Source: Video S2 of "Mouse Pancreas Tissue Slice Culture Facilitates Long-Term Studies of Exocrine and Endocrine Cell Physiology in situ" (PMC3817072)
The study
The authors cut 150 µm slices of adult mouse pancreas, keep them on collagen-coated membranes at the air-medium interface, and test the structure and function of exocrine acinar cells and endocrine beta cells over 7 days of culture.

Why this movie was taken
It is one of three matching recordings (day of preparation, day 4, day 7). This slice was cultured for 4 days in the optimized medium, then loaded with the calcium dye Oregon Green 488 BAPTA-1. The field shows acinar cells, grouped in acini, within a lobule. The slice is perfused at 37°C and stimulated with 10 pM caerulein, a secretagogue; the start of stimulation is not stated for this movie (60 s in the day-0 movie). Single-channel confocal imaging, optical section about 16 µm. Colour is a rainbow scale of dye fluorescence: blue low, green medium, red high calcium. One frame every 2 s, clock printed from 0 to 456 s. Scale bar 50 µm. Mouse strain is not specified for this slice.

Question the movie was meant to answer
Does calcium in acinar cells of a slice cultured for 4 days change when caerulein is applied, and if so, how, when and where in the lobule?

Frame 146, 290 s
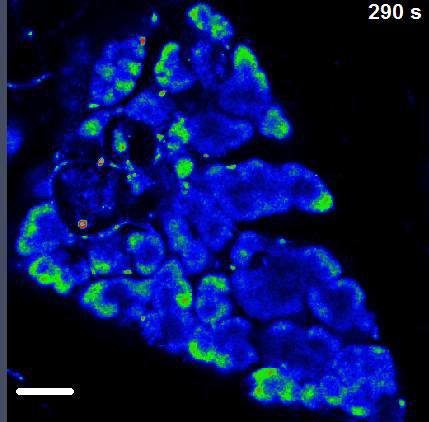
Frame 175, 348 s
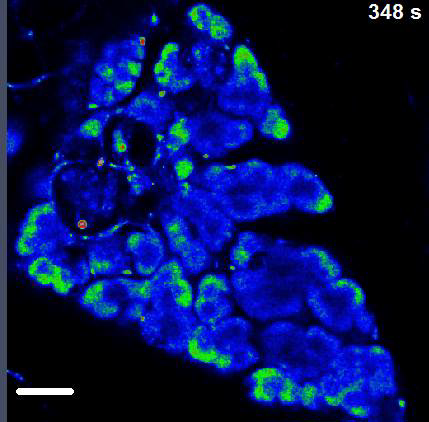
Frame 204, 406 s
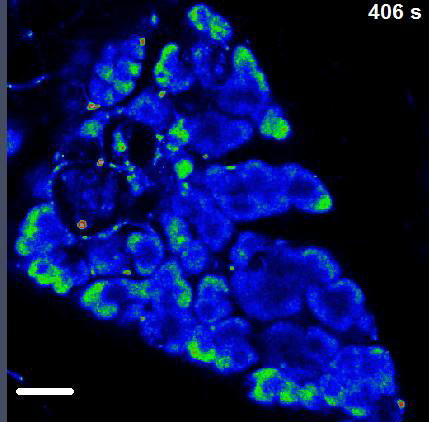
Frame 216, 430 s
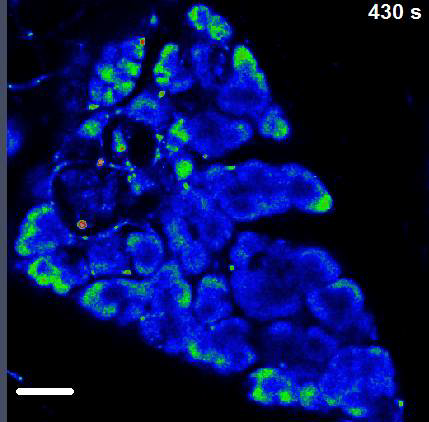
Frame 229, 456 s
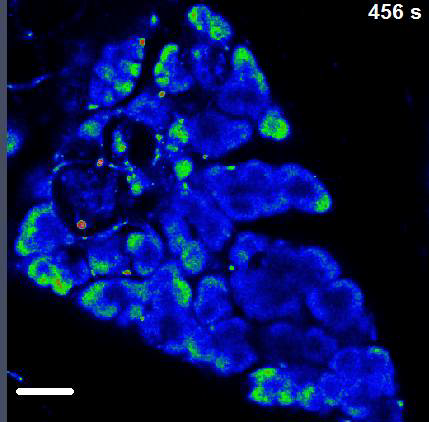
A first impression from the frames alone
Two interstitial bodies flash in sequence late in the movie. The first body is moderate at 402 s, near-saturated at 406 and 416 s, and partly recovered at 428 s. The second is faint at 406 s, intense at 416 s and low again by 428 s. They lie roughly 50 µm apart by the scale bar. The sampled acinar outlines hold, so the large depth jumps do not explain it. Debris should not rise and recover. Stellate cells, nerve fibres, endothelial cells or macrophages can all give calcium transients, and stellate cells usually respond to bradykinin or ATP more than to CCK. The order could be a signal passing through stroma or vessel wall, or two unrelated events. The notes treat such specks as debris.

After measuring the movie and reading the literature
Two cells between acini flash calcium
In one mouse pancreas slice cultured for four days, two small bodies between the enzyme-secreting acini, most likely living cells with fine processes, each brightened strongly and recovered within seconds of each other, but nothing shows that one triggered the other, and one of them had also flashed alone six minutes earlier.

What cannot be shown comes first: there is no cell label, no z-stack, no blocker and no recording without caerulein, and the one relay test available went against a relay, because B2 also fires without B1.

The flashes themselves are real. B1, at the base of the upper-left acinus, is steady for nearly seven minutes, jumps within one frame at 404 s, holds for about 20 s and recovers. B2, 53 um away just outside the wall of the dark space, peaks at 412-418 s with a brief dip and recovers. Neighbouring specks and image position hold. A fine line up the acinar edge lights with B1; drawn on some frames and tested on others it beat all 3000 shifted controls. B2 has a shorter, less secure line. Debris and focus changes explain this poorly, so I take both as living non-acinar cells, about 80%.

The order is weak evidence of a signal. It is seen once. B2 had flashed alone at 20-28 s with B1 silent. Nothing is seen leaving B1 towards B2. One B2 event within 8 s of B1 happens about 7% of the time by chance. B2's line led its body in the late event but stayed dark in the early one, so I withdraw any process-to-body rule. In favour of a link, a third dim body flashes at 414 s; three in 10 s has a chance of about 0.3-0.6%, but that body was chosen afterwards.

Cell type is a guess: stellate first, macrophage and nerve or glia close behind. CCK did not act on stellate cells, macrophages or neurons in earlier work, so a direct caerulein effect is unlikely. Spontaneous spikes are reported in macrophages and in a probable neuron, but a small control series found none in stellate cells or macrophages. The nearest work, PMC6046068, also describes nerve signals running along stellate processes; only the cultured, caerulein-treated setting is left as new.

It repeats in 0 of 2 other movies, where the detector finds acinar oscillations. All five figures and Table S1 were opened and none shows it; the text was searched by keyword. Verdict: two stromal-cell transients seen once together in one slice; cause and link untested.

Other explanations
1) Focus or depth change, 6%. For: real focus shifts occur elsewhere (about 36-50, 148-164, 248-250 s); image correlation drifts slowly at 400-416 s. Against: no step, flat neighbours; those shifts do not produce a flash in B1.
2) Drifting or rotating bright particle, 7%. For: small, near saturation, 1-2 px centroid movement while bright. Against: both bodies visible before and after in the same place; attached line lights with B1 in held-out frames.
3) Compression or colour-map artefact, 4%. For: blocks and clipping exaggerate size; the B2 dip at 414 s and the B2 line (8 pixels) are near this limit. Against: 5-12 frame duration, ordinary patches do not reach the B1 line's score.
4) Spill-over from acinar cells, 3%. The cell at (90,127) rises at 410-420 s, but it oscillates about every 60 s and lies elsewhere.
Separate question, linked firing (ATP, other paracrine signal or shared nerve input): about 35%. For: B1, B2 and S3 fire within 10 s in a 53-um patch; chance 0.3-0.6%, but S3 was picked after seeing the cluster. Against: B2 fires alone; no front; B2 line does not lead in its other event.

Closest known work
Nearest: PMC6046068 (opened). Same: in mouse pancreatic lobules, non-acinar cells flash separately from acini, including one apparently unprovoked short signal in a probable neuron, and signals propagating in nerve cells along stellate bodies and processes (n=14). Differs: lobules not cultured for days, high K+ evoked, cell types tested pharmacologically.
PMC8788766 (opened): macrophages show an occasional spontaneous spike; no effect of 100 nM CCK. Differs: no 4-day culture.
PMC4713750 (opened): CCK never elicits signals in stellate cells; they load dye better and have long processes.
PMC8903325 (opened): no spontaneous signals in stellate cells (n=4) or macrophages (n=9), which speaks against the spontaneous reading.
PMC9165796 (opened): OGB-1 slices; passages read concern acinar cells.
Left as new: only the setting, a 4-day cultured slice under caerulein, with two unlabelled cells.

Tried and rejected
Whole-frame shift and duplicate frames (none at 404-420 s). Particle drift. B1-B2 kymograph (signal only at the B2 end). My earlier 'process lights before body' for B2: seen in 1 of 2 events, so withdrawn as a rule. First box trace for the B1 process was weak (4.2 SD at best); the shaped, held-out mask was stronger. S3 rise at 34-50 s: coincides with a focus shift, not counted. Bodies at (402,405) and (347,420): frame edge, the second follows focus steps. Day-0 (80,135): flicker. Day-7 (159,81), (253,49): acinar-sized cells. First detector too lax (400 hits in the main movie), replaced by the blob census.

